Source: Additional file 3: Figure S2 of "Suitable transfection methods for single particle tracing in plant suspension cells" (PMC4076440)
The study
The authors compare three ways (PEG, electroporation, heat shock) of getting small fluorescent DNA probes into living wild-type Arabidopsis thaliana suspension-culture protoplasts, for imaging endogenous RNA.

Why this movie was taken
It is the example of a heat shock transfected protoplast (500 nM probe, 30 min at 28°C, then about 24 h recovery). The probe is a molecular beacon (Atto550 dye, BHQ2 quencher) against exon junction 6 of RS2Z33 transcripts; it is quenched when closed and designed to fluoresce when it opens on its target. Single greyscale panel, 532 nm excitation, 100x objective, EMCCD camera; the caption calls it a zoom on the nucleus and surrounding area, but nothing is labelled in the frames. Illumination was 5 ms per frame, with 30 ms between frames by the caption (Methods: 35 ms delay); 100 frames. Camera pixels are 160 nm, so the field is about 20 µm wide if not rescaled. No scale bar or clock. The light-sheet style (HILO) illumination is likely but not stated for this file.

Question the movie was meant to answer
What beacon signal can be seen in a living protoplast after heat shock transfection, and how does it behave over time against the background?

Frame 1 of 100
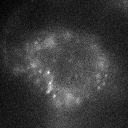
This is a living Arabidopsis protoplast, a cell stripped of its wall, about a day after mild heat shock was used to carry in a DNA molecular beacon. RS2Z33 encodes an SR-type splicing factor. Its pre-mRNA is spliced in the nucleus, and the mature mRNA is exported to the cytoplasm for translation. Because the beacon targets an exon junction, it should favour spliced transcripts: pairing opens the hairpin and frees Atto550 from its quencher. Nuclease cleavage and protein binding are known to give false beacon signal (PMC3502855), and trapping in organelles could too, so brightness alone does not prove hybridization. The movie covers only 3 to 4 seconds, long enough to follow particle motion but not transcription.

At the start, a granular shell of signal surrounds a dimmer interior roughly 8 µm wide. Guided by the caption, I read these as cytoplasm around a probable nucleus, though a vacuole could look similar. The beacon therefore shows no strong nuclear accumulation, only a few faint spots there. The shell holds several near-diffraction-limited spots and one bright, kinked strand almost 3 µm long at its inner edge. The strand is far too large for a single mRNA; clustered probe, several emitters lined up along a membrane, an organelle that has taken up probe or an autofluorescent body would all fit. The hazier patches may combine residual beacon fluorescence, autofluorescence and out-of-focus light.

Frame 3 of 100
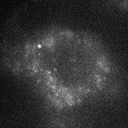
Two populations now separate within the shell. Its hazy patches barely shift over about 60 to 70 ms, so they probably belong to slow cytoplasmic structures or trapped probe, while the sharp emitters change from frame to frame. The kinked strand is gone in the very next frame. An organelle carried by streaming could not leave that fast: plant organelles move at about 1 µm/s (PMC4591342), a few hundredths of a micrometre in 30 ms. Nor is one fast molecule likely, since smearing 3 µm within a 5 ms flash would need diffusion faster than small DNA has even in water. Several emitters lit together along one structure is my best guess; fast bleaching or blinking could then switch them off.

One spot on the far side of the shell holds position for two frames, brightening before it disappears, which suggests brief confinement or binding. By frame 3 another bright spot stands out on the opposite side; it either moved into focus or brightened there. Neither need be an RNA-bound beacon. The interior stays dim, with only faint spots.

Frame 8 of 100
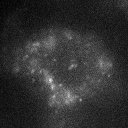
Some emitters now seem to be held in place at and just inside the shell's inner edge, while others pass through or blink out within a frame. Over about 150 to 175 ms the bright spot from frame 3 is gone by the next frame, but a site on the inner edge shines in frames 1, 3, 4 and 6. Just inside it, one spot shows in frames 3, 6 and 7. A fainter one, already visible in frame 1 about 1.5 µm farther along, stays put in every frame from 3 to 8. A freely diffusing oligonucleotide would not hold position for that long, so these are probably bound or confined probes, or probes that blink or rebind. This does not show that they are on RS2Z33 mRNA or at nuclear pores.

In frame 8 the middle of the interior gains its first clear signal, a cluster about 1 µm long, either several emitters or one smeared by motion. Held spots weakly favour nucleoplasm over fluid vacuole, although cytoplasm above or below could contribute. The hazy shell barely changes.

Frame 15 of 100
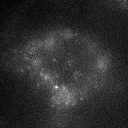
Emitters inside the probable nucleus now return to the same places, as expected if some probe is held there or rebinds. Where frame 8 showed the cluster, the interior is nearly dark one frame later. A sharp spot then appears in frame 10, is gone by frame 11, and another shines in frame 14 about 0.5 µm away. The spots stay sharp through a 5 ms flash, in which free oligonucleotide would blur, so these emitters are slowed, but the gaps mean they need not be one molecule. Blinking, hairpin opening and closing, or movement out of focus could explain them.

Nearer the inner edge, a faint spot keeps its position from frame 8 to 15 (roughly a quarter second) despite dim frames, which strengthens the binding reading. This modestly favours nucleoplasm over vacuole.

The shell's haze stays in place as its emitters change: a short streak in frame 11 gives way to compact spots nearby, and by frame 15 the brightest emitter is on the inner edge.

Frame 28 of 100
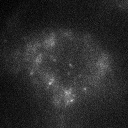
An area near the middle of the probable nucleus now holds beacon signal for about 0.4 s, the clearest sign yet that probe is tethered or slowed there. A bright emitter sits at one point in frames 17 to 19. In frames 20 and 21 weaker spots show about 0.4 to 0.6 µm away, either the same molecule moving or others. From frame 22 signal settles about 0.2 µm from the first point and stays through frame 28, brightening in frames 24 and 26. Bleaching alone cannot explain the recovery; blinking, hairpin opening, axial movement or probe exchange could. Slow RNA-protein complexes or probe stuck to chromatin or a nuclear body would both fit, so RS2Z33 RNA remains unproven.

The faint site nearer the inner edge goes dark in frames 19 and 20, then returns in place from 21 to 28. Together these sites strengthen the case for nucleoplasm over fluid vacuole.

The shell's inner-edge emitter wanders over about 0.5 µm through frame 19 and is dark in frames 20 and 21; signal returns nearby in frames 25 and 26, by rebinding, reopening or a new arrival. Elsewhere in the shell, spots turn over faster against the persistent haze.

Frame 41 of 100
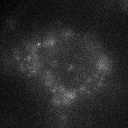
Beacon signal in the middle of the probable nucleus is now pinned more tightly than before, supporting attachment to something nearly immobile. Its main emitter dims and recovers at the same spot, within roughly 0.1 µm, through frame 40. In frames 31 and 33 the signal more than doubles and its peak shifts by about 0.2 µm, back to the point lit in frames 17 to 19, so a second probe probably lights up beside the first. Other companions appear 0.5 to 1 µm away, in frames 29, 33 to 35, 37, 39 and 40, at changing positions. Several sites may therefore share one region, perhaps chromatin or a nuclear body. From a bright spot in frame 40 only a faint patch remains one frame later, from defocus, motion or a dark state.

The site nearer the inner edge is visible in almost every frame, brightest in 33, 36 and 40, still where it was in frame 1 (now over 1 s), then fades almost completely in frame 41.

In the shell, most bright spots last only a few frames. One is bright in frames 35 and 36 and again in 40 and 41, with weaker signal between, as blinking or rebinding would give. The haze persists. None of this identifies RS2Z33 RNA.

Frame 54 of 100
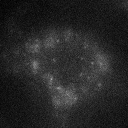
Beacon signal in the probable nucleus stays anchored at its two best-followed sites until the central one goes dark. The central emitter recovers from its faint state in frame 41, is bright in frames 44 and 46 and weak from 47 to 51, always within about 0.1 µm where a single spot can be placed. Companions come and go around it: in frames 45 and 48 clear spots light about 1 µm or more away and do not stay. The anchor is therefore one point, while short-lived emitters scatter over a wider area, which weakens the idea of one compact structure holding them all. In frames 52 to 54 no central spot can be seen; release, bleaching, a long dark state or drift out of focus could explain this.

The site nearer the inner edge dims in frames 44 and 45, is bright in 46 and returns in place to frame 54, 1.6 to 1.9 s after frame 1. Its near-immobility favours a fixed anchor or trapping over freely diffusing mRNA.

In the shell, bright emitters along the inner edge still change within a few frames. One hazy lobe narrows by frame 54, so cytoplasmic structures there may be slowly shifting.

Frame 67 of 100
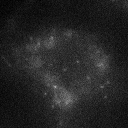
The central anchor in the probable nucleus lights up again, so its loss by frame 54 was a dark interval. Signal returns in frame 55 within about 0.1 µm of the old position and shows there faintly from 57 to 62, then is gone from 63 to 67. A return this exact points to the same attachment site; whether the same molecule recovered or a new one bound cannot be told. A separate emitter about 1.3 µm away then holds its place in frames 65 to 67, and another weak spot joins in frame 67.

The site nearer the inner edge weakens: it shows in place in frames 55, 57 and 61, then no longer clearly in single frames.

Elsewhere on the inner edge, clustered signal persists but changes shape through frame 63 and is gone in 64. A compact emitter nearby is bright in frame 65, dark in 66 and back within about 0.2 µm in 67. That gap fits blinking, reopening or rebinding at a tether better than slow travel.

By frame 67 several sharp spots lie beyond the shell's haze, perhaps in thin cytoplasm, vacuole or medium. Not every emitter therefore belongs to the perinuclear cytoplasm.

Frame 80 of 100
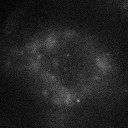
A new site in the probable nucleus now holds beacon signal almost motionless, the tightest confinement so far. Its emitter is absent in frames 67 and 68, brightest in frame 69, then dimmer but in the same place in every frame through 80 (about 0.35 s, within roughly 0.1 µm). It brightens again in frames 74 and 77, so bleaching alone does not explain its dimming; blinking, defocus or exchange of probes could. In other cells mRNA-protein complexes released from the gene move through the nucleus by diffusion (PMC5501912) and would usually wander farther in that time, so attachment to chromatin or a nuclear body is more likely. Probe stuck there, or paired with RNA held there, would look the same. Farther into the interior another spot recurs in place in frames 72 to 74 and 77, while others come and go.

Beyond the shell's haze, one emitter stays put in every frame from 67 to 73, then is gone in frame 74. That makes free vacuolar sap or medium unlikely for this one; membrane or thin cytoplasm fits better.

On the inner edge, a very bright flash in frame 70 is followed by two dark frames. Signal then returns in every frame from 73 to 79 within about 0.5 µm, again suggesting reopening, exchange or a tethered emitter. The haze persists.

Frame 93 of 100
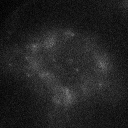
The probe site that lit up in the probable nucleus in frame 69 keeps its anchor until frame 87, about 0.55 to 0.65 s in all, and is dark from 88 to 93. Its emitter fades in frame 82 and brightens again in frame 84 at the same place, so blinking or exchange still fits better than bleaching alone. A companion nearly 1 µm away stays put in frames 84, 85, 87 and 88 and shows faintly there in 90 and 93. It lies within about 0.1 µm of a spot seen once in frame 29, so it may be another reused site, on chromatin or a shared scaffold. The site near the inner edge, followed since frame 1, also signals weakly in frames 88, 89 and 93. Other interior spots, in frames 84, 89 and 93, lie within about 0.8 µm of each other: slow motion or several probes.

At the shell's outer margin, an emitter holds position in frames 86 to 89, brightest in 88; signals in 90 to 93 lie farther out, so it may have come free or others replaced it. A bright shell spot in frame 87 is dimmer in 88 and 89 and gone by 91. The haze persists, and RS2Z33 binding remains unproven.

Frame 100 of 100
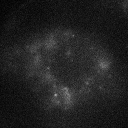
In its last 0.2 to 0.25 s the protoplast still shows both beacon behaviours, brief flashes and sites that signal repeatedly. Just inside the probable nucleus's inner edge, the site followed since frame 1 signals again in frames 93, 94 and 97, still within about 0.2 µm of where it began more than 3 s earlier. A neighbour about 0.8 µm away shows in 95, 98 and 99. Both show together, one brighter than the other, in frames 97 and 98, so these are two emitters rather than one moving back and forth; blinking, hairpin reopening or rebinding at two anchors would fit. Deeper in, an emitter holds place in frames 93 and 94 and is faint in 95 as a second lights up about 0.8 µm away; both areas are dark by 98.

In the shell, a bright inner-edge spot in frame 95 is followed in 96 by an equally bright one about 0.7 µm away, which fades by 97: one emitter moving or two in turn. Another first appears in frame 100. The haze stays put, about a third dimmer than at the start, probably from bleaching.

Overall, single spots can be followed against a positionally stable background in this heat-shocked protoplast. Repeated signal points to retention, not to binding of RS2Z33 RNA; a beacon lacking that target sequence would test this.

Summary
This Arabidopsis protoplast carries an RS2Z33 beacon designed to fluoresce when it opens on spliced transcripts, although cleavage, protein binding (PMC3502855) or trapping can also give signal. Over 3 to 3.5 s, patchy perinuclear cytoplasm, as I read it, surrounds a dimmer, probable nucleus. Its hazy lobes stay nearly in place and dim by about a third, probably by bleaching, while sharp emitters come and go. A kinked strand almost 3 µm long lasts only frame 1, too brief for an organelle carried by streaming.

Inside the probable nucleus, some probe is slowed or held. A central area lights from about 0.4 s; from frame 22 its signal is pinned at one point, flickers until frame 51, is dark in frames 52 to 54, and returns to that point in frames 55 and 57 to 62. Nearer the inner edge, a site signals in place in most frames from 1 to 57, then only weakly or occasionally, and clearly again in frame 97. Another site lights at 2.0 to 2.4 s (frame 69) and holds until frame 87; in frame 100 faint signal returns within about 0.3 µm.

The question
The movie answers the question partly. It clearly shows single bright spots after heat shock over a persistent, uneven background, mostly in the shell and more sparsely in the probable nucleus. Many last one or a few frames (the shell spot in frame 87, the flash in frame 95). Others stay within about 0.1 to 0.2 µm, often with dark gaps (frames 1 to 57, 22 to 62, and 69 to 87, the last dimming without clear gaps). Retention, blinking or exchange would explain these better than free diffusion. The movie does not show that spots are RS2Z33 RNA or confirm the compartments. One cell without an untransfected control cannot separate probe haze from autofluorescence.

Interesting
1. Interior sites stay almost fixed while their signal drops and recovers (frames 1 to 57, 22 to 62, 69 to 87), and the central one returns to the same point after a dark interval. Probe or RNA could be tethered to chromatin or a nuclear body. I am fairly sure of confinement, unsure of the anchor. A non-targeting beacon and labelled chromatin and speckle proteins would test this.

2. The shell's hazy lobes hold position from frame 1 to 100, although organelles in streaming plant cells move at about 1 µm/s on average (PMC4591342). The perinuclear cytoplasm may be quiet or held by cytoskeleton. Their stability is clear; the cause is a guess, and slight changes in lobe shape suggest it is incomplete. Organelle markers, longer movies and actin-disrupting drugs would help.

3. Signal recurs along the shell's inner edge (frames 15 to 26, 65 to 79, 93 to 99), wandering or reappearing within about 0.5 to 0.7 µm. Probe might pause at the nuclear envelope or pores, or stick to adjacent membranes. Confidence is low because out-of-focus cytoplasm overlaps there. A nucleoporin marker imaged simultaneously with targeting and non-targeting beacons would distinguish these.

